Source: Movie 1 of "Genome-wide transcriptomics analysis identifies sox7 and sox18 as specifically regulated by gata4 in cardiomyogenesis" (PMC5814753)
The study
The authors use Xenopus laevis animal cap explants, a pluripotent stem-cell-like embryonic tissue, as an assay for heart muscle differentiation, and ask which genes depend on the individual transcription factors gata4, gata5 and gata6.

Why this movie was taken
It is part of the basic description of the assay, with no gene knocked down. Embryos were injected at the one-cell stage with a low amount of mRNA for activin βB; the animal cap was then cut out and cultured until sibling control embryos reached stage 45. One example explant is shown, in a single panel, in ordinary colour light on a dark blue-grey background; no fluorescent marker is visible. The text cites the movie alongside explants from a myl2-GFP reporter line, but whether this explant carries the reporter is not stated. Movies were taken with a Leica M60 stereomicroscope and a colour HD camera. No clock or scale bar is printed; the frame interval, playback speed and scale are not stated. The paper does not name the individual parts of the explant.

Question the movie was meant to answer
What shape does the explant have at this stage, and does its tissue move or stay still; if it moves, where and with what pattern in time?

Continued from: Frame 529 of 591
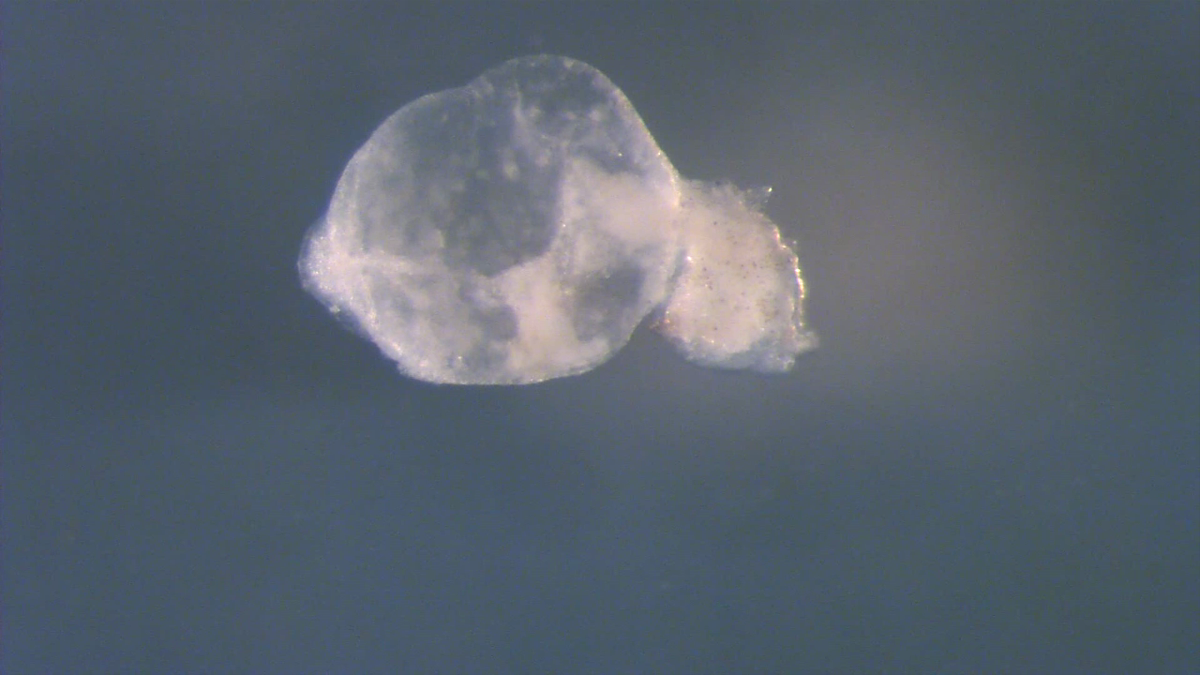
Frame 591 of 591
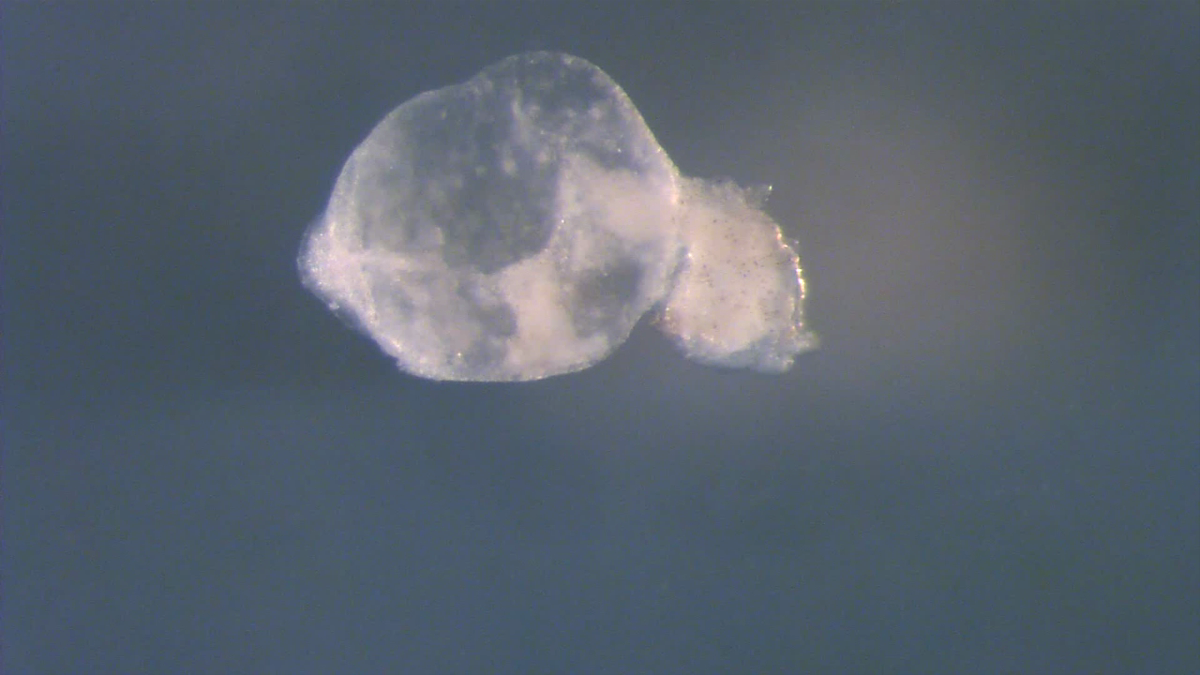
The contractile tissue is still beating as the movie ends and has nearly reset to its resting form. It first finishes its previous relaxation and rests. Just past the middle of the interval, the bulge and the strand beneath it dip and are pulled toward the lobe again. By the last frame they are back up, although the bulge is still drawn about a third of its excursion toward the lobe. The patch and its window keep their basic arrangement. The lobe's centre hardly travels, but it rocks by about 2.5 degrees at the peak.

The vesicle's lower wall moves down with the bulge and returns before it, so the wall is probably drawn along as the junction with the lobe is pulled down, rather than pushed out by fluid pressure alone. Muscle in or near the patch and strand probably does the pulling, and elastic, fluid-filled epithelium helps restore the shape.

Overall, this explant is a hollow vesicle joined to a compact lobe, with recurrent, reversible movement centred on the vesicle. That fits self-paced cardiomyocytes induced by activin, but the movie alone gives neither a reliable rate nor proof of cell identity.

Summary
Activin signalling has redirected part of this animal cap, which has formed a thin, fluid-filled vesicle joined to a compact, opaque lobe. Excitable muscle, probably cardiomyocytes, deforms the vesicle rhythmically. In other work, femtomolar activin mRNA or activin treatment gives beating animal caps (PMC3966229). Eleven beats occur, with main strokes near frames 3, 59–63, 117, 171–177, 224–230, 284, 338, 396, 450–455, 509 and 563, about 56 frames apart on average. The first frame is still close to rest, so the opening shift is a contraction and frames 17–45 are its relaxation. Each stroke is complete within about 10 frames and moves the bulge by about 2% of the vesicle's width. The tissue holds until about frame 17 of the cycle, recoils until about frame 30–35, and then lies nearly still. Each picture persists for about four frames, which limits timing. The resting anatomy persists throughout, with slow drift.

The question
The explant is a rounded, translucent vesicle with a shallow upper bulge and whitish internal tissue, attached to a smaller, ragged, opaque lobe. The vesicle beats; the lobe's centre travels little, but the lobe rocks by about 2.5 degrees. Contraction is fast, relaxation slower, and the quiet phase takes a little under half the cycle. The movie answers shape and pattern clearly. Location is answered partly: tissue converges repeatedly on the margin of the dense patch that faces the clear cavity, but layers sliding over each other could look similar, so the pulling cells are not identified. Rate in seconds and cardiac identity are not answered.

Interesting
First, strokes recur every 53–60 frames without obvious slowing. One dominant pacemaker could drive the tissue. In two other movies from this paper, activin-induced explants sharing a dish move rhythmically at different intervals, as expected if each carries its own pacemaker, while uninjected explants only drift and turn. I am confident of the regularity, less of its source. Calcium imaging could locate the origin, and blocking gap junctions could test coupling.

Second, the bulge and far wall move toward the lobe while the upper patch first moves the opposite way, and the patch and strand lose focus until they relax. The vesicle therefore does not simply tilt as a rigid body; a local pull, partly out of the focal plane, fits better, with the junction drawn down and the lobe rocked passively. I am moderately sure of the local pull, less of the muscle's depth. High-speed imaging with a myl2 reporter, then troponin staining, would test it.

Third, recovery is staggered: the lower wall and lobe return first, and the bulge returns from the lobe last. Lingering tension near the patch or slow viscoelastic recoil could cause this. The whole explant also creeps upward by about 3% of the vesicle's width, the lobe by roughly two thirds as much, so most of it is common drift. Stopping beats with a myosin inhibitor such as blebbistatin, while tracking fixed landmarks, would separate drift from wall recovery.

